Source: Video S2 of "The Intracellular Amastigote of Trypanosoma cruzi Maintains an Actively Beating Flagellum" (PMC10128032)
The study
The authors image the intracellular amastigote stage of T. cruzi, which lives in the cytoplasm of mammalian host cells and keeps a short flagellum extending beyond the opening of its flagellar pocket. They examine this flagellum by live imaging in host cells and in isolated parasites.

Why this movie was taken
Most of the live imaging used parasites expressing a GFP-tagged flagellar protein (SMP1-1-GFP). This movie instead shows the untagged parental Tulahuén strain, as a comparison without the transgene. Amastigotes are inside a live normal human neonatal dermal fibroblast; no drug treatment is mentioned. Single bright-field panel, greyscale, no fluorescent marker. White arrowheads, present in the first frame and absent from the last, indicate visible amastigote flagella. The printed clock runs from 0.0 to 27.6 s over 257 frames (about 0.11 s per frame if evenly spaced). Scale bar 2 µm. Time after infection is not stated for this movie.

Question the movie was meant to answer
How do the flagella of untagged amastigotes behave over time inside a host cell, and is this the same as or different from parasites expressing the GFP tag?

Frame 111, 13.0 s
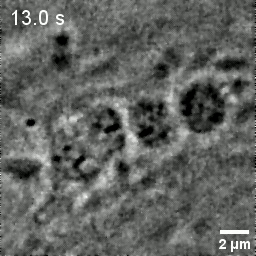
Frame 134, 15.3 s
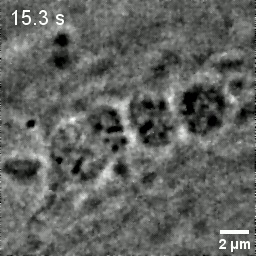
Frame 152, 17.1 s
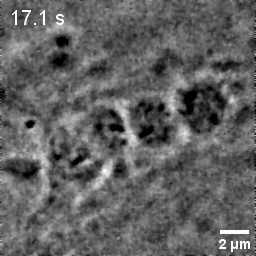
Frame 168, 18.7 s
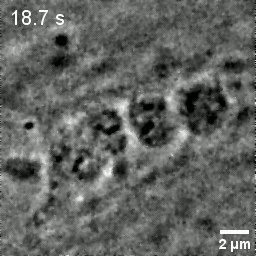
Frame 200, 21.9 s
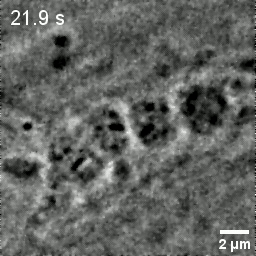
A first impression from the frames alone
Flagellum repeats a one-sided inward hook from the same site, with seconds between clear strokes. Seen: the process stands straight and clear of the body, then hooks inward over it, beginning near 11.7, 18.4 and 24.4 s, each time from the same site and toward the same side. The clear strokes are about 6-7 s apart, with briefer appearances between them (for example 10.0-10.3 and 17.6 s). Inference: the beat may be asymmetric, closer to a slow power-and-recovery stroke than to a travelling flagellar wave, and may be intermittently triggered. With only three clear strokes and frequent loss of the flagellum from view, neither the interval nor the one-sidedness is secure. Strokes to the other side or along the optical axis would be missed.

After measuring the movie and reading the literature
Parasite's short flagellum flicks at irregular intervals
In one untagged Trypanosoma cruzi amastigote inside a human cell, the short flagellum bent over its own body six times in 28 seconds at uneven intervals, and whether such bends always go to one side differs between the few cells filmed.

The decisive tests of this finding cannot be run on these movies: no movie has depth, none is fast enough to resolve a waveform, and the faint flagellum in this one could not be traced along its length. What follows is limited by that, and by one cell measured per movie.

The amastigote of Trypanosoma cruzi carries a flagellum of about 2.7 um. In this bright-field movie of untagged parasites, the first reader saw the rightmost cell hook it inward three times, to the same side, 6-7 s apart.

The hooks are real. In frames 98-106, 166-176 and 230-243 a dark process stands up from one place on the edge and curls over the body. The body does not shift more during strokes than between rest periods, though its interior contrast changes slightly.

The timing claim fails. The kymograph shows six strokes, five also detected by score. Only two of five gaps are 6-7 s; one is 1.6 s, and a 2 s cut in the clock hides one onset.

One-sidedness is insecure. No outward hook was seen in six strokes, but the edge track is symmetric and there is a small outward swing before the last stroke.

The other five movies divide. Large one-sided hooks recur in one, the CL Brener cell: 21 excursions over 20 degrees one way and none the other, though three smaller opposite ones exceed 15 degrees. Its 19 intervals fit random triggering (CV about 1). The Brazil cell shows a weaker one-way curve. The Y cell bends strongly both ways. Movies S1 and S6, Tulahuen like this one, often shorten to a dot and do not settle sidedness; S6 strokes fail the simple random-timing test at high thresholds.

The source already reports quasiperiodic beating, variable between cells, with pauses visible in its plots and with three-dimensional rotation. Its beat measure is independent of cell orientation, and I found no analysis of bend side. Leishmania promastigotes have a fixed-direction asymmetric beat, so sidedness in a relative would not be surprising.

My reading is irregular, sometimes held bending of a short flagellum, with apparent sidedness depending on cell and view. Power-and-recovery strokes are not shown, and no cause was tested. What remains new is small: a possible randomly timed, one-sided, held flip in some cells, clear in one of five other movies. Fast volumetric imaging with the kinetoplast or pocket marked, in many parasites, would decide whether the bend side is fixed.

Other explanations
1. True power-and-recovery stroke. For: repeated same-side hooks in S2 (6 strokes) and S3 (21). Against: Y bends both ways; no distinct recovery path is seen; 0.1-0.2 s sampling cannot resolve waveform. The needed centreline and curvature trace could not be made in S2, because contrast is too poor. About 8%.
2. Three-dimensional or rotary motion with only one phase in focus. For: S1 and S6 shrink to dots; the source reports three-dimensional rotation; S2 interior contrast changes with strokes. Against: S3 shows base and bent shaft in focus for many frames. Not testable without z-stacks. About 40% that it dominates sidedness in S2.
3. Host structure or body blocks one direction. Not tested in these movies; the source finds beating persists after isolation but does not report direction.
4. A regular 6-7 s pacemaker. Contradicted by S2 gaps (2 of 5 only) and by S3. Under 3%.
5. Drift, body rotation or repeated frames. Rejected as sole cause; slight tilt or focus coupling remains possible. Under 4%.

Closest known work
PMC10128032 (source, opened) is nearest: same cells, irregular slow beating. Left over: bend side and dwell, here in single cells only.
PMC7595685 (opened in passages): the asymmetric beat of Leishmania has power strokes in one fixed direction, and paralysed mutants keep a static bend to the fixed side. Same idea; differs in free-swimming promastigotes, known axes, 400 Hz. One-sided bending in a relative is therefore known.
PMC10470501 (commentary, opened): repeats quasiperiodic and rotational beating, asks whether a reduced or absent paraflagellar rod changes waveform; nothing on sidedness in amastigotes.
Abstracts only, not opened: PMC7616081 (noisy Chlamydomonas beat intervals), PMC5110981 (Leishmania ciliary waveform). PMC3263639 (T. cruzi epimastigote beat) was unavailable.

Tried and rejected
Ridge tracking of the S2 flagellum hit its limit during strokes; replaced by an edge track, which compresses amplitude and came out symmetric. First S3 angle track failed after about 48 s from base drift; redone with a drifting base. Mode-referenced angles alone do not show sidedness: Y gives no frames below -25 degrees although its bend changes sign, so signed bend was used. Score controls were not clean. My first draft said 20 intervals for S3; it is 20 onsets and 19 intervals. Random timing was tested against a dead-time null in S3, S4 and S6 and failed in S6 at 30 and 35 degrees. Tip-first or base-first bending was not judged (0.1 s sampling and kymograph geometry). The body-shift test crashed and was rerun.

